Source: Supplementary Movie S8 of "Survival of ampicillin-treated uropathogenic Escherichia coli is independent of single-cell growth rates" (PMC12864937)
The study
The authors grow a clinical isolate, CFT073, in microfluidic devices, film single cells before, during and after ampicillin, and ask how growth before the drug relates to each cell's fate.

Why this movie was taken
It is one of the single-cell examples in M9 minimal medium with glucose, without the glucose analogue used elsewhere to slow growth. Cells carry a plasmid expressing YFP (green), merged with phase contrast (grey); the authors score loss of YFP as lysis. Medium flows constantly at 37 °C; 50 µg/ml ampicillin is present from 03:40 to 08:40 ("AMP" in the movie), with drug-free M9 before and after. Single panel; one frame every 10 min for about 19 h; printed clock in h:min; scale bar 5 µm. The arrow marks a cell the authors follow. The coverslip carries SU-8 microchambers and pillars; the curved outlines are not labelled in this movie.

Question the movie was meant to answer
What does the arrowed cell do before, during and after ampicillin, and what happens to its neighbours?

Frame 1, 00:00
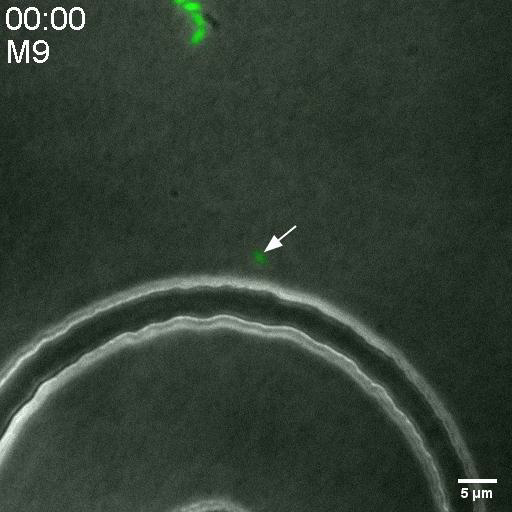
These are uropathogenic *E. coli* under flowing glucose minimal medium, where cells can normally elongate and divide; they lie just outside a curved wall, probably the rim of a round microchamber, rather than inside it. To grow, each rod must keep cutting its peptidoglycan wall and inserting new strands, which penicillin-binding proteins cross-link against turgor. Ampicillin acylates those enzymes, so a cell that keeps building and cutting its wall weakens it and bursts. Slow or non-growing cells are therefore expected to last longer, although in other work growing *E. coli* can survive ampicillin too (PMC12074638). The drug arrives at 03:40 for five hours, so the film can ask whether this cell's growth beforehand relates to its fate. YFP made from the plasmid is retained while the envelope holds, and its sudden loss reports lysis.

For now the cells are drug-free. The arrowed cell sits alone near the wall, as a short, dim spot about 2 µm across with little phase contrast. It may contain little YFP, perhaps because it is small or poorly active, but a tilted or out-of-focus cell would also look faint. Farther away, several bright rods lie end to end, probably recent siblings, beside a dark body without YFP that could be a non-expressing or dead cell. One frame cannot show which cells are growing.

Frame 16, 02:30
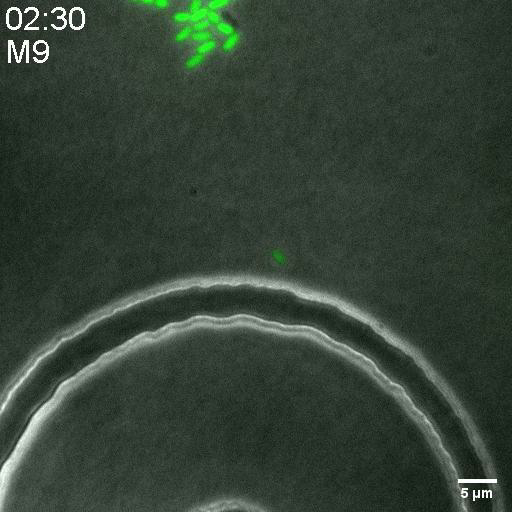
The colony and the arrowed cell behave very differently in the same drug-free glucose medium. The neighbours elongate and divide: a short chain of about four visible rods becomes a cluster of about fourteen, all still bright. The rod at the colony's free tip separates from its sister at 00:50 and again at 02:00, a cycle of about 70 min, and the visible bright area doubles roughly every 75 min, although the colony is cut off by the field edge. These cells must be building and cutting wall continuously, the state ampicillin exploits.

The arrowed cell neither divides nor elongates over 2.5 h. It remains one dim rod just under 2 µm long, and its total YFP stays level; its displacement matches that of the wall, so it has not migrated. It stays faint as focus changes, which makes defocus a weaker explanation than low YFP content. Since growth is not diluting its YFP, the cell probably makes little of it, as expected if it is dormant, in long lag or damaged. Retained YFP suggests an intact envelope but does not prove viability. The dark body beside the colony also shows no clear growth.

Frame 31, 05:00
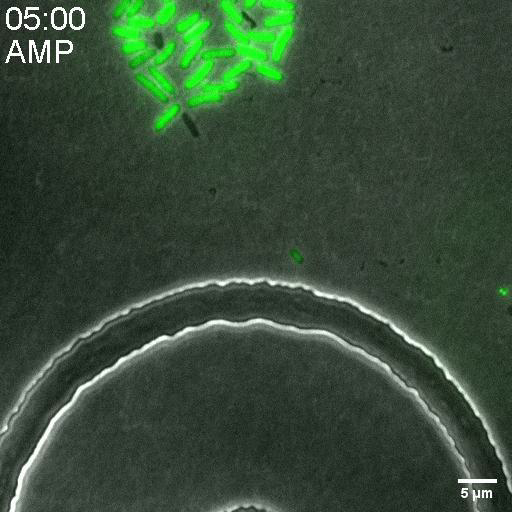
Ampicillin is now killing the growing neighbours, but the arrowed cell has not lysed. The colony more than doubled its visible cells by drug arrival at 03:40, to just over thirty, partly as more of it pushed into view. In the drug its rods kept elongating while their number hardly changed: typical length went from about 2.4 to 4.2 µm, with many reaching nearly 5 µm. Ampicillin probably blocks septal synthesis by PBP3 while mass and wall growth continue; its action on other PBPs then lets wall cutting outpace repair. Filamentation followed by lysis is a common response to β-lactams (PMC7082316).

Clear lysis starts 60–80 min into exposure, about one generation. A cell at the far field edge goes first: a bright rounded shape at 04:40 becomes a dark body with small fluorescent remnants by 04:50. By 05:00 a rod at the colony's free edge is also dark and without YFP, though the edge cells were all bright ten minutes earlier. It keeps a rod shape, so an emptied wall sacculus probably remains. Another dark body has appeared inside the colony. Blur hides the colony from 03:50 to 04:10, so its first half hour in the drug cannot be followed closely.

The arrowed cell stays about 2 µm long, undivided, with its dim YFP retained. With little wall turnover, ampicillin would have little to corrupt, but its viability is still untested.

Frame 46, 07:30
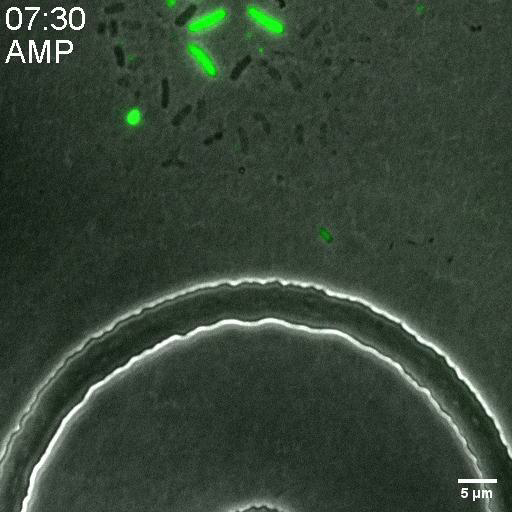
Ampicillin has now lysed most of the growing colony, while the arrowed cell persists. Of some thirty visible bright neighbours, only three intact rods and one rounded body remain fully or largely in view. Most of the loss falls between 05:20 and 06:50, about 1.7–3.2 h into exposure, and then slows sharply. Before lysis some cells form bright bulges or rounded bodies, and one is caught at 05:50 as an irregular, dimming smear of YFP. Probably the membrane herniates through wall defects and then ruptures, as in other β-lactam lysis (PMC8372035), leaving rod-shaped ghosts that gradually pale. One bright body pinches into two round ones by 06:00; one of these is lost by 06:20 and the other still holds YFP, so it is likely a wall-deficient spheroplast or sealed membrane remnant, not a healthy survivor.

The three remaining rods are not dormant. The one that can be measured throughout lengthens from about 5.3 to 5.7 µm between 06:50 and 07:30 and becomes slightly wider, so it is still growing slowly without dividing. Slower growth, or less damage by chance, could explain why these rods outlast their siblings.

The arrowed cell remains about 2 µm long and dim after nearly four hours of drug. It shifts relative to the wall together with nearby debris, so this is passive drift. Its persistence fits low wall turnover, but a dead, unlysed cell would look the same.

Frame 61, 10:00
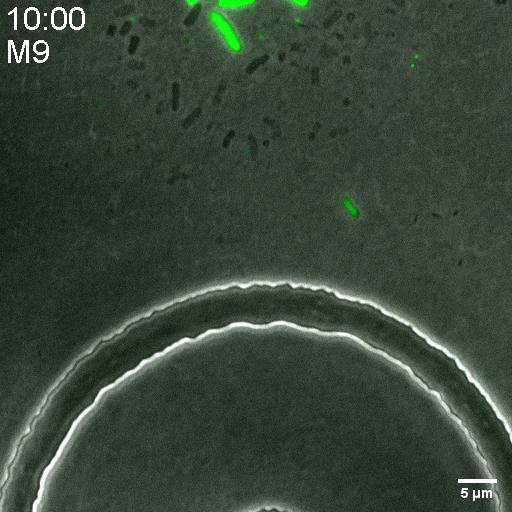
The arrowed cell is probably waking up. With ampicillin gone since 08:40, it has lengthened from just under 2 to about 2.8 µm, and its total YFP has nearly doubled. The rise begins around 09:00–09:10 and builds steadily over successive frames, so it follows drug removal by only 20–30 min. Defocus can blur its outline, but a gain this large and progressive favours real elongation. That weakens the dead-but-unlysed explanation: the cell appears to have sat out the drug with little wall synthesis, then resumed building wall and protein. It has not divided, so full recovery is unproven.

The rounded body still held YFP at 08:50 but is gone by 09:00. It either ruptured or was swept away around the medium switch, consistent with a fragile spheroplast. A second rounded body comes into view at the field edge from 08:50, beside the old colony's ghosts.

The three bright rods also outlast the exposure. The one that stays wholly in view has kept lengthening, from about 5.7 µm at 07:30 to 5.9 µm at 08:40 and 6.8 µm by 10:00, without dividing. It therefore grew slowly in the drug and goes on growing after it, so survival may not be limited to the non-growing cell. The ghosts show no recovery.

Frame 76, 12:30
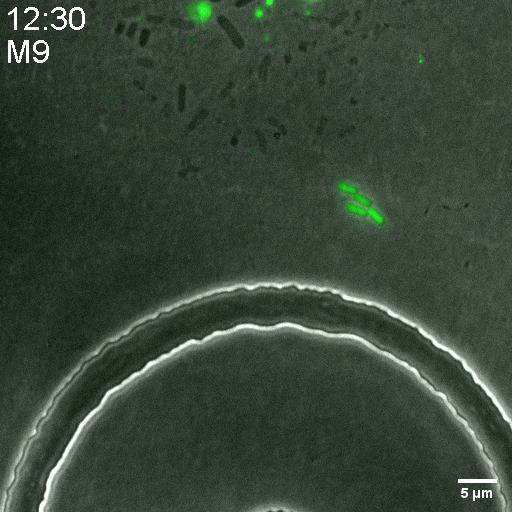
The arrowed cell is now confirmed as a survivor: it resumes division and founds a new microcolony. The rod constricts by 10:30 and is two by 10:50, about two hours after drug removal, and these become four by about 11:50. The second round thus follows the first by roughly 60 min, similar to its neighbours' pre-drug pace. The daughters are about 2.5 µm long, so septation works, and they brighten despite dilution by growth. YFP synthesis has therefore restarted and outpaces dilution. Dormancy or a very long lag, with little wall turnover, probably protected it; heritable resistance was not tested.

The late-lasting neighbours fail. A rod partly cut off by the field edge loses its YFP between 10:00 and 10:10, and the fully visible rod, by then about 7 µm long, between 10:20 and 10:30, leaving a slightly shorter ghost. Two small fluorescent spheres appear beside it in that same frame, probably vesicles shed as it or a neighbour burst. The third rod dims or slips past the field edge around 11:20, so its fate is unclear. The rounded body at the field edge swells and dims to about 3.3 µm across by 11:10, as a wall-deficient spheroplast would. Lysis this late, in rods that never stopped elongating, suggests that ampicillin's wall damage was not repaired as growth went on. My suggestion that these rods might be survivors now looks wrong, at least for the two seen to lyse.

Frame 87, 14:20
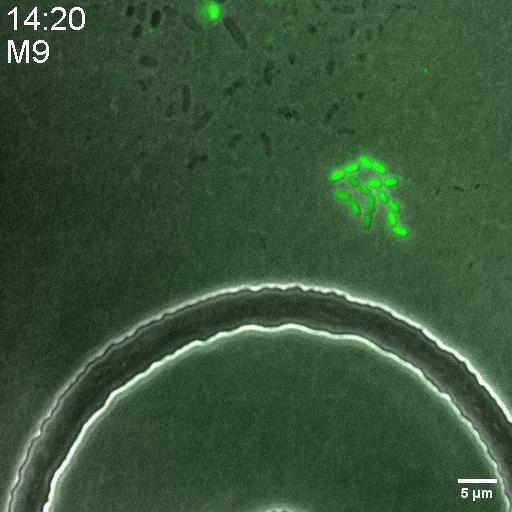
The survivor's descendants are now in steady, nearly synchronous growth: four rods become eight by 13:10 and about sixteen by 14:20, a doubling time of roughly 70 min. That matches the pace of the neighbours before the drug, so the founder's long arrest was not passed on as slow growth. This favours a reversible dormant or lagging state over a permanent growth defect, although no second drug challenge tests resistance. The rods divide at about 2–2.5 µm with no filaments, bulges or lysis, so elongation and septation are both working.

YFP differs between branches: the two outer rods at 12:30 give brighter descendants than the inner two. Sisters probably inherit similar YFP and plasmid content. Rising background makes absolute brightness less reliable.

Among the neighbours, the rounded body shrinks and its YFP gathers to one side, but it keeps its signal. The small spheres beside it drift past the field edge one after the other, the last around 14:00, still fluorescent, so they are not seen to rupture. None visibly regrows, and the ghosts remain inert.

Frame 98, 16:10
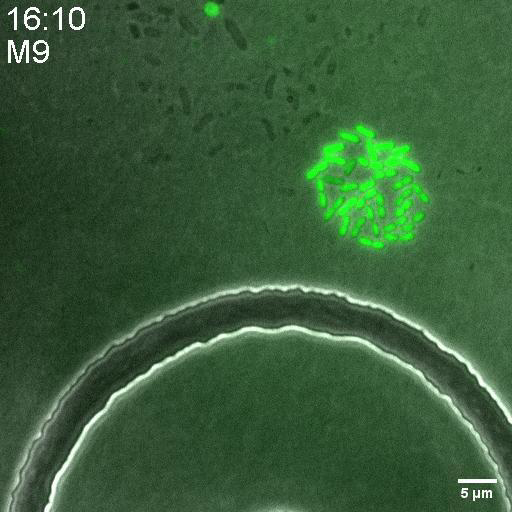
The survivor's descendants keep growing exponentially: about sixteen rods become roughly thirty by 15:20 and around fifty by 16:10, so the doubling time remains close to 65–70 min. Divisions still come partly in waves, as expected only a few generations after one founder. As daughters elongate against one another, the end-to-end chains fold sideways and fill in, turning the branched cluster into a nearly round, apparently single-layered microcolony. The rods show no filaments or lysis, so wall growth and septation remain balanced long after the drug.

The YFP differences between branches narrow as many dimmer rods brighten, so expression is probably still recovering from the founder's arrest. Two adjacent dim rods stand out, probably daughters of one dim inner cell. They keep an intact rod shape, so low plasmid copy number or weak expression explains them better than lysis.

Among the old neighbours, the rounded body still holds YFP but does not regrow, and the pale ghosts only shift passively.

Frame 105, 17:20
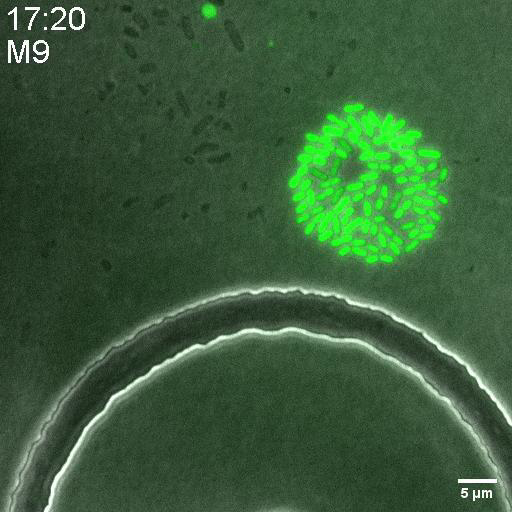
The survivor's lineage completes roughly another doubling in 70 min, from around fifty rods to about a hundred, so growth shows no sign of slowing. Flowing medium probably still feeds the whole colony. The microcolony widens from about 15 to 20 µm and stays nearly round and apparently one cell thick: growing daughters push their neighbours outward and fill many of the gaps. One cell-free pocket persists beside the dim rods, probably a packing gap, since no rod there visibly loses YFP.

The two dim rods have become about three or four, still dim and clustered. They are therefore alive and dividing, which strengthens inherited low plasmid copy number or weak expression over damage. It also shows that low YFP alone does not mean dormancy; the founder's lack of elongation was the better evidence.

The old neighbours' rounded body keeps its YFP without regrowing. The ghosts scatter and shift relative to one another, passive movement of emptied walls.

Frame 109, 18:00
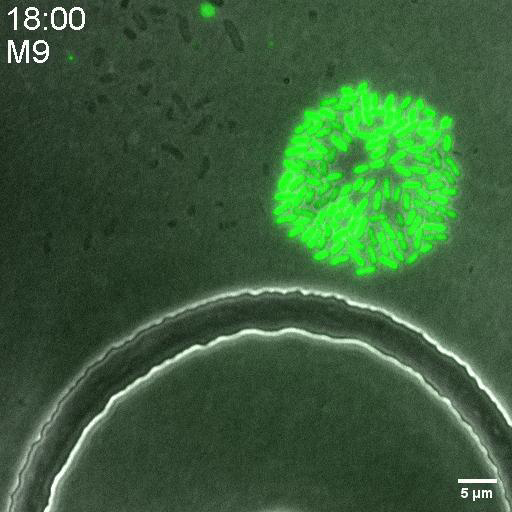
The survivor's lineage keeps growing at its earlier pace. The microcolony widens from about 21 to 25 µm in 40 min, a footprint gain of nearly one half, and its countable rods rise by a similar factor, from about 100 to 150. Both are close to what a 65–70 min doubling predicts, so there is no sign of slowing. Elongation and division are running side by side: some newly separated rim rods of about 1.8 µm at 17:20 now reach about 2.4 µm, probably nearing their next division, but the colony as a whole does not shift to longer cells. The near-synchrony of the first generations has mostly faded, as expected when small differences in cycle time accumulate.

Elongating rods press on their neighbours and align in parallel or fan-like patches, as expected from mechanical crowding. In the densest areas their outlines merge, so some may be tilting or starting to overlap; fluorescence glare could look similar. The pocket beside the dim rods persists without visible lysis next to it.

The old neighbours' rounded body remains fluorescent without growing. A tiny YFP speck settles among the shifting ghosts, probably a drifting envelope fragment rather than a recovering cell.

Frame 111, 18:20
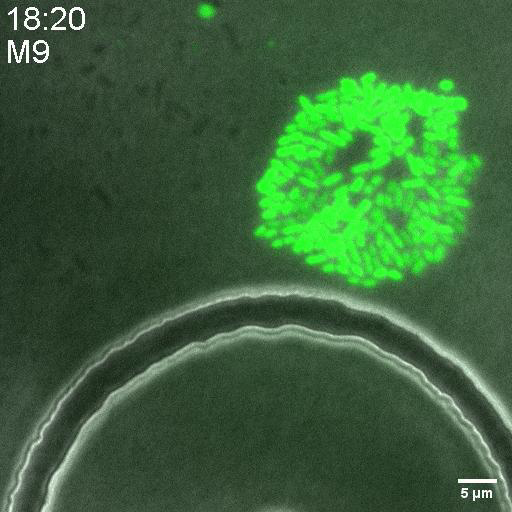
The survivor's lineage keeps growing, and some of the expected division wave is now visible: at 18:10 a rod on the colony edge nearest the wall appears to have split into two short daughters, and several rods nearby look shorter. The microcolony widens from about 24 to 28 µm.

Its footprint grows by roughly a third in 20 min, more than a 65–70 min doubling predicts (about 22%). Defocus at 18:20 enlarges the outline, but the colony also seems to loosen. A gap opens on the side away from the wall, the old pocket widens, the rim becomes ragged and one short rod sits free of it. Growth pressure pushing cells apart probably explains this; flow or weak adhesion may help. No fresh ghosts appear around the gaps, so lysis is unlikely, though the blur could hide a few.

The old neighbours' rounded body persists without regrowth. The ghosts fade with focus, so they need not have disintegrated.

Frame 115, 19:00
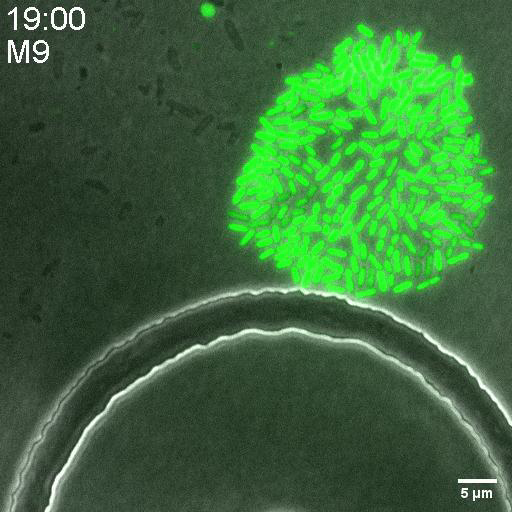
The survivor's lineage is still growing exponentially as it reaches the curved wall. The microcolony widens from about 28 to 34 µm; its footprint grows roughly 1.5-fold in 40 min, matching a 65–70 min doubling, so the excess at 18:20 was probably blur and loosening. Roughly 300 rods, mostly 2–2.5 µm long, show no filaments or bulges.

Growth pressure rearranges the colony: most of the extra width lies away from the wall, and between 18:40 and 18:50 interior rods spread apart and break up the large pocket. No ghosts appear in it once focus returns, supporting a packing gap over lysis. Bright rim patches overlap, perhaps from tilting or stacking. Dim rods remain intact.

The old neighbours' ghosts reappear without regrowth, and the rounded body remains inert. Overall, the arrowed cell did not grow before or during ampicillin, then recovered, while visible growing neighbours lysed or failed to recover. This fits dormancy-based persistence, but one cell cannot prove cause or exclude resistance.

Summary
Growing *E. coli* must cut and rebuild peptidoglycan. Ampicillin inactivates the enzymes that cross-link it, so continued growth weakens the wall until turgor bursts the cell and YFP escapes. Before the drug (00:00–03:40), neighbouring cells doubled roughly every 70 min, while the arrowed cell stayed a dim, undivided rod just under 2 µm long. Under ampicillin, the neighbours elongated with little division and began lysing after 60–80 min. Most were lost between 05:20 and 06:50, leaving ghosts, three long rods that still grew slowly, and a rounded body by 07:30. The arrowed cell kept its YFP and size throughout, probably because it had little wall turnover to corrupt. After drug removal at 08:40, it began elongating around 09:00–09:10, reached about 2.8 µm by 10:00, divided by 10:50, and founded a colony doubling every 65–70 min, the neighbours' former pace: four cells by 11:50, about sixteen at 14:20 and roughly 300 at 19:00. None of the visible neighbours recovered.

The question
The movie answers clearly for the arrowed cell: it showed no division and no measurable growth before ampicillin (00:00–03:40), remained intact and undivided during it, then elongated and divided afterward (from about 09:10, expanding through 19:00). Most visible growing neighbours lysed during treatment. Two of the three rods that outlasted it lost their YFP after drug removal (10:00–10:10 and 10:20–10:30), and none visibly regrew. The answer is partial for neighbours cut off by the field edge, including the third rod. The contrast fits protection by dormancy or long lag, but one survivor cannot establish cause. The study's companion movies show that lack of growth is neither necessary nor sufficient: growing cells survive in M9 (S6), and a cell described as non-growing is killed (S10). In other work, most ampicillin survivors from exponential cultures were growing beforehand, whereas non-growing ones dominated after stationary phase (PMC12074638). Without a second drug challenge, heritable resistance is not excluded here; in companion movie S5, in LB, a survivor's progeny were killed on re-exposure.

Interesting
First, the founder's elongation began about 20–30 min after drug removal, following some 9 h without clear growth. Drug removal may have released it, or it may have woken by chance, with earlier wakers killed. The timing is clear; the cause is uncertain. Vary drug duration and compare waking times across many dormant cells, including undrugged controls.

Second, two rods that outlasted ampicillin lysed 1.5–2 h after removal. The measurable one had kept lengthening through the drug, from about 5.3 µm at 06:50 to 7 µm at 10:10, so growth did not stop and then restart. Accumulated, unrepaired wall damage may have become lethal; I am moderately confident. Track wall synthesis with fluorescent D-amino acids, and test whether slowing growth after treatment rescues such cells.

Third, a rounded body at the field edge kept YFP from 08:50 to 19:00, swelling to about 3.3 µm and then shrinking, without regrowing. It is probably a spheroplast or sealed membrane remnant, so YFP retention alone could overstate survival. Similar bodies stay fluorescent without regrowth in companion movie S10, yet in S6 rods appear beside and after large shapeless bodies, and other work describes L-form-like survivors shedding rods (PMC12074638), so shape alone does not settle viability. Test it with membrane-potential and permeability dyes, and try regrowth in osmoprotective medium.

